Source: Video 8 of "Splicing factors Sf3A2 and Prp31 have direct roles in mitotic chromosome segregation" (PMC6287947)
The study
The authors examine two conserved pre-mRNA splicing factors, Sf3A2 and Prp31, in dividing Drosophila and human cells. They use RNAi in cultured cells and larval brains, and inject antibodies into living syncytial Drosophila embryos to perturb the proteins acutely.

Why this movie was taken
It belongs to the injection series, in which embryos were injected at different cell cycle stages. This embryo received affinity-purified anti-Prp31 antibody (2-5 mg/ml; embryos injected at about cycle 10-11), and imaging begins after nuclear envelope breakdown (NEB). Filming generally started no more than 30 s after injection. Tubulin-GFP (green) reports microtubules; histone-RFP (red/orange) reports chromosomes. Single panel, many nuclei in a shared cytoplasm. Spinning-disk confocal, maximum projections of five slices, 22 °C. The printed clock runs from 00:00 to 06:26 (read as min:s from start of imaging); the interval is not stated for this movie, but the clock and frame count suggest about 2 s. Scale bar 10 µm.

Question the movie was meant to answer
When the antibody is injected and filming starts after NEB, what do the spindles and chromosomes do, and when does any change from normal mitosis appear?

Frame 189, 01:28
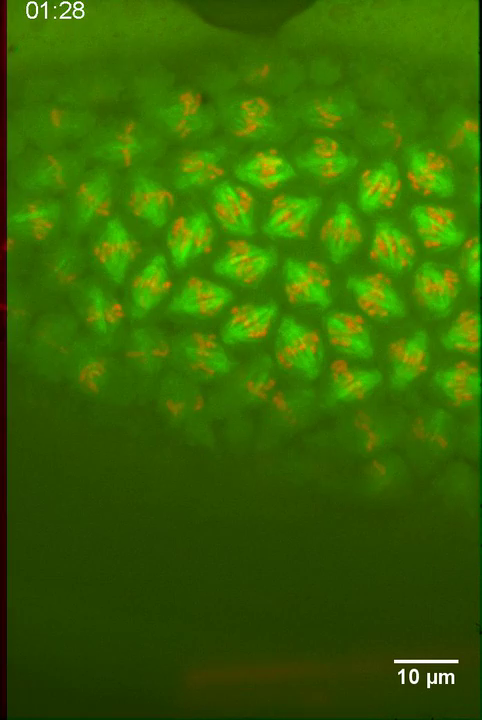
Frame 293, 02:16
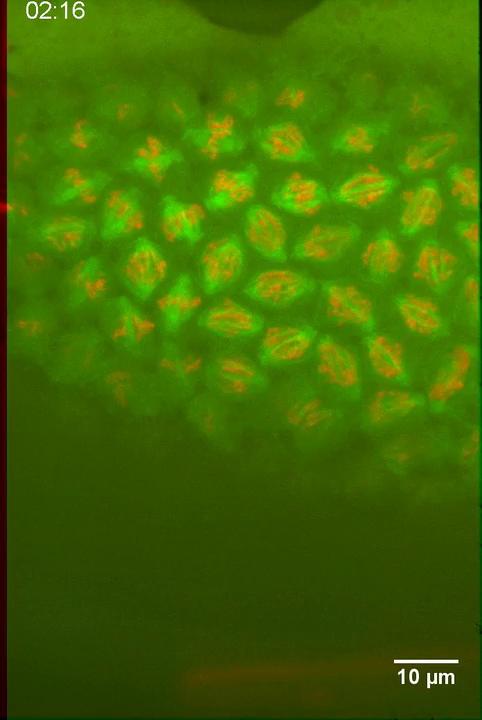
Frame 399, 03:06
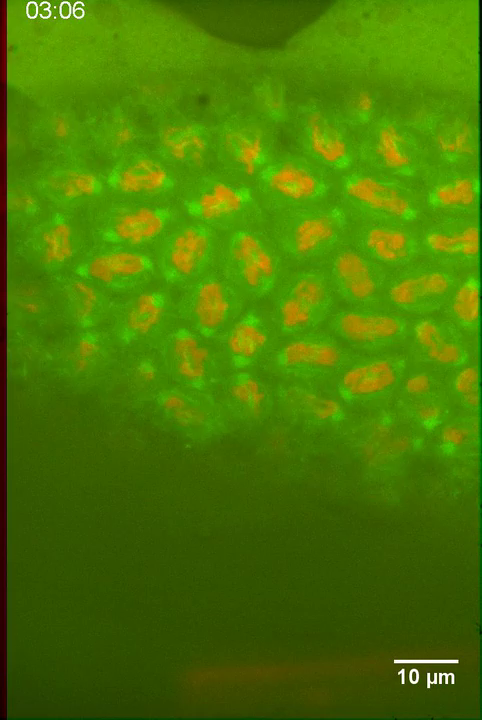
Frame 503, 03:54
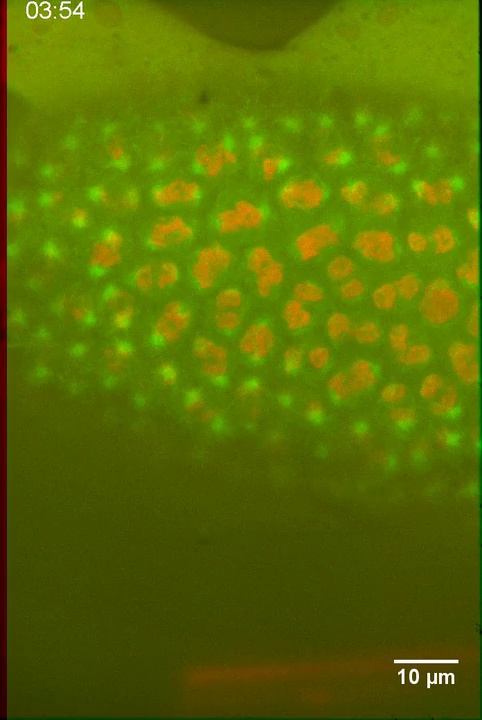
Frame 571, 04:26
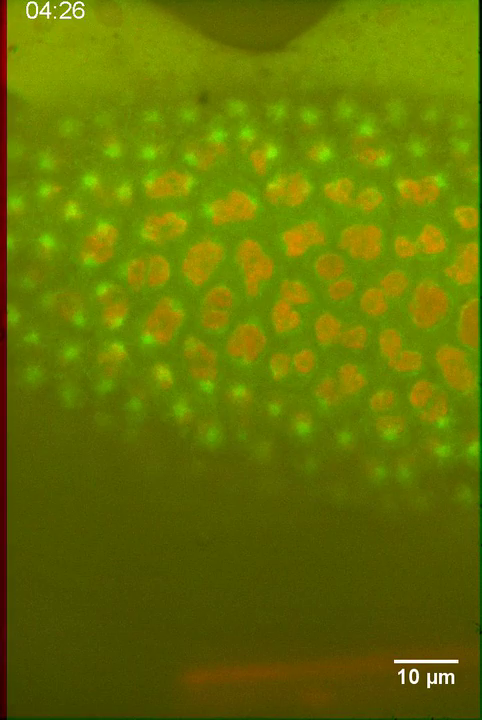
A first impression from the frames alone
Nuclei sweep collectively about 15 µm during the failed anaphase and do not return. Seen: the notes report only the later drift. From about 02:12 to 03:06 the layer moves toward the right margin, where anaphase began, and somewhat inward. One right-of-centre nucleus travels roughly 15 µm or more, at up to about 0.4 µm/s around 02:44-02:56, while the embryo edge and its notch stay put. It then stops, recoils by a few µm by about 04:24, and later creeps the same way again. Known: syncytial nuclei make back-and-forth movements around anaphase, variously linked to spindle elongation, cortical actomyosin and cytoplasmic flow. Inference: here poles part by only 1-2 µm, so a large flow may not need full spindle elongation, and the missing return stroke may reflect the absent midzones or daughter arrays.

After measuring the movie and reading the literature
Nuclei sweep together while failing to divide
In one fly embryo injected with an antibody that blocks chromosome separation, all 23 nuclei that could be followed to the end swept about 16 µm the same way as their spindles broke down and only partly sprang back; what drives this was not tested.

Early fly nuclei share one cytoplasm, and waves of mitosis shove the layer around. The first reader saw the nuclei of an anti-Prp31 embryo sweep toward the right margin during a failed anaphase and not come back.

What could not be tested comes first: there is no mock matched for cycle and position, no yolk, actin or myosin marker, and nothing visible beyond the right margin. The cause is therefore open.

The motion is real. Of 29 nuclei tracked, 23 were followed to the end. All 23 moved 12.0-15.6 µm rightward between 130 and 202 s, about 16.6 µm overall with the inward component. Velocimetry agrees, peaking near 0.3 µm/s. By 270 s 19 of 23 had recoiled, typically 3.5 µm; the four leftmost had not yet. By 384 s 22 of 23 were beyond their 202 s position and one was level. "Do not return" holds, with a partial recoil.

It is not a stage shift. The edge notch widens without translating, a left-right pair stretches 12% and then shortens to 0.91, and reversal passes from right to left between about 200 and 236 s.

Timing only partly supports a link to anaphase. Peak speed follows spindle collapse at all 40 overlapping points, but peak time is nearly the same across the field, with lags from 12 to about 52 s, so it is not locked to each nucleus's phase. Rightward creep begins at about 50-60 s, well before local collapse. Division outside the frame or post-injection flow could explain both.

Other movies are mixed. In Video 7 (anti-Sf3A2) five seeds moved 3-9 µm left, unequally and so non-rigidly, then all came back past their start. This counts against missing midzones as the reason for no return. In Video 6 (anti-Prp31) six seeds moved about 13-18 µm and recovered only 2-3 µm, but its lower edge also moved about 13 µm, so embryo movement is not excluded. Video 5 drifts throughout. In the mock five seeds moved 0.5-4 µm, against a simple "normal movement" reading, though position and spacing differ.

The source passages, Figure 4, its supplement 2 and the reporting form do not describe layer movement; the images of supplements 1 and 3 were not opened. Collective displacement to new equilibrium positions after anaphase waves is published for normal embryos (PMC3813724).

Verdict: a confirmed movement of a known kind in one embryo. What is left as new is its occurrence with failed segregation.

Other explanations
1. Injection pressure, leak or wound flow (15% as main cause). For: motion starts before local anaphase; peak speed is nearly simultaneous across the field; the edge band may be leaked cytoplasm; the notch widens during the sweep; mock moved little, though it too was injected. Against: peak is about 3 min after injection; reversal is graded from right to left.
2. Stage shift or whole-embryo roll (5% for Video 8). For: Video 5 drifts about 26 µm, and Video 6's lower edge moves about 13 µm in y at x=300. Against in Video 8: notch does not translate; strain and graded reversal.
3. A specific loss of the return stroke from Prp31 inhibition or missing midzones (5%). For: Videos 6 and 8 (both anti-Prp31) keep most of the sweep. Against: Video 7 (anti-Sf3A2) returns; recoil exists; no matched mock.
4. Tracking or refocus artefact (<2%). Against: two methods agree; kymograph.
Remaining about 10%: undetermined mixture.

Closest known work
Nearest opened: PMC3813724 (Idema et al. 2013). Same: nuclei move collectively after metaphase and anaphase onset, following the wavefront, to new equilibrium positions over up to about half of interphase, so lack of full return is not itself abnormal. Differs: normal embryos with completed division; displacement amplitudes were not legible in the text I read, so size was not compared. Left as new: only that such a sweep occurs in an embryo whose segregation fails.
PMC10645513 (opened): cortex-driven flows carry nuclei in cycles 4-6; earlier cycles, no mitotic failure.
PMC9259616 (opened): says some early fly nuclear movements come from pulsed flows coupled to divisions, and cites Lv et al. 2020, 'The emergent Yo-yo movement of nuclei driven by cytoskeletal remodeling'. That paper was not found or opened; what I recall of it is a lead, not a test.

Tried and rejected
Tile PIV on the top band first gave an apparent 10-13 µm shift; rejected because the tiles included moving nuclei and notch shape change. Left-edge spindle-collapse times (126-130 s) treated as focus/curvature artefact. The Video 6 outline check failed as a control: the left-edge value sits at the frame border (0.6-2.5 µm), and the lower edge at x=300 moved from 75 to 88 µm between 120 and 216 s, so I withdrew the statement that the outline moves only a few µm. Video 5's drift not counted. Pole separation not measured, so the '1-2 µm' elongation claim is unchecked. No statistical comparison of return strokes: one embryo per movie, films end at different phases.

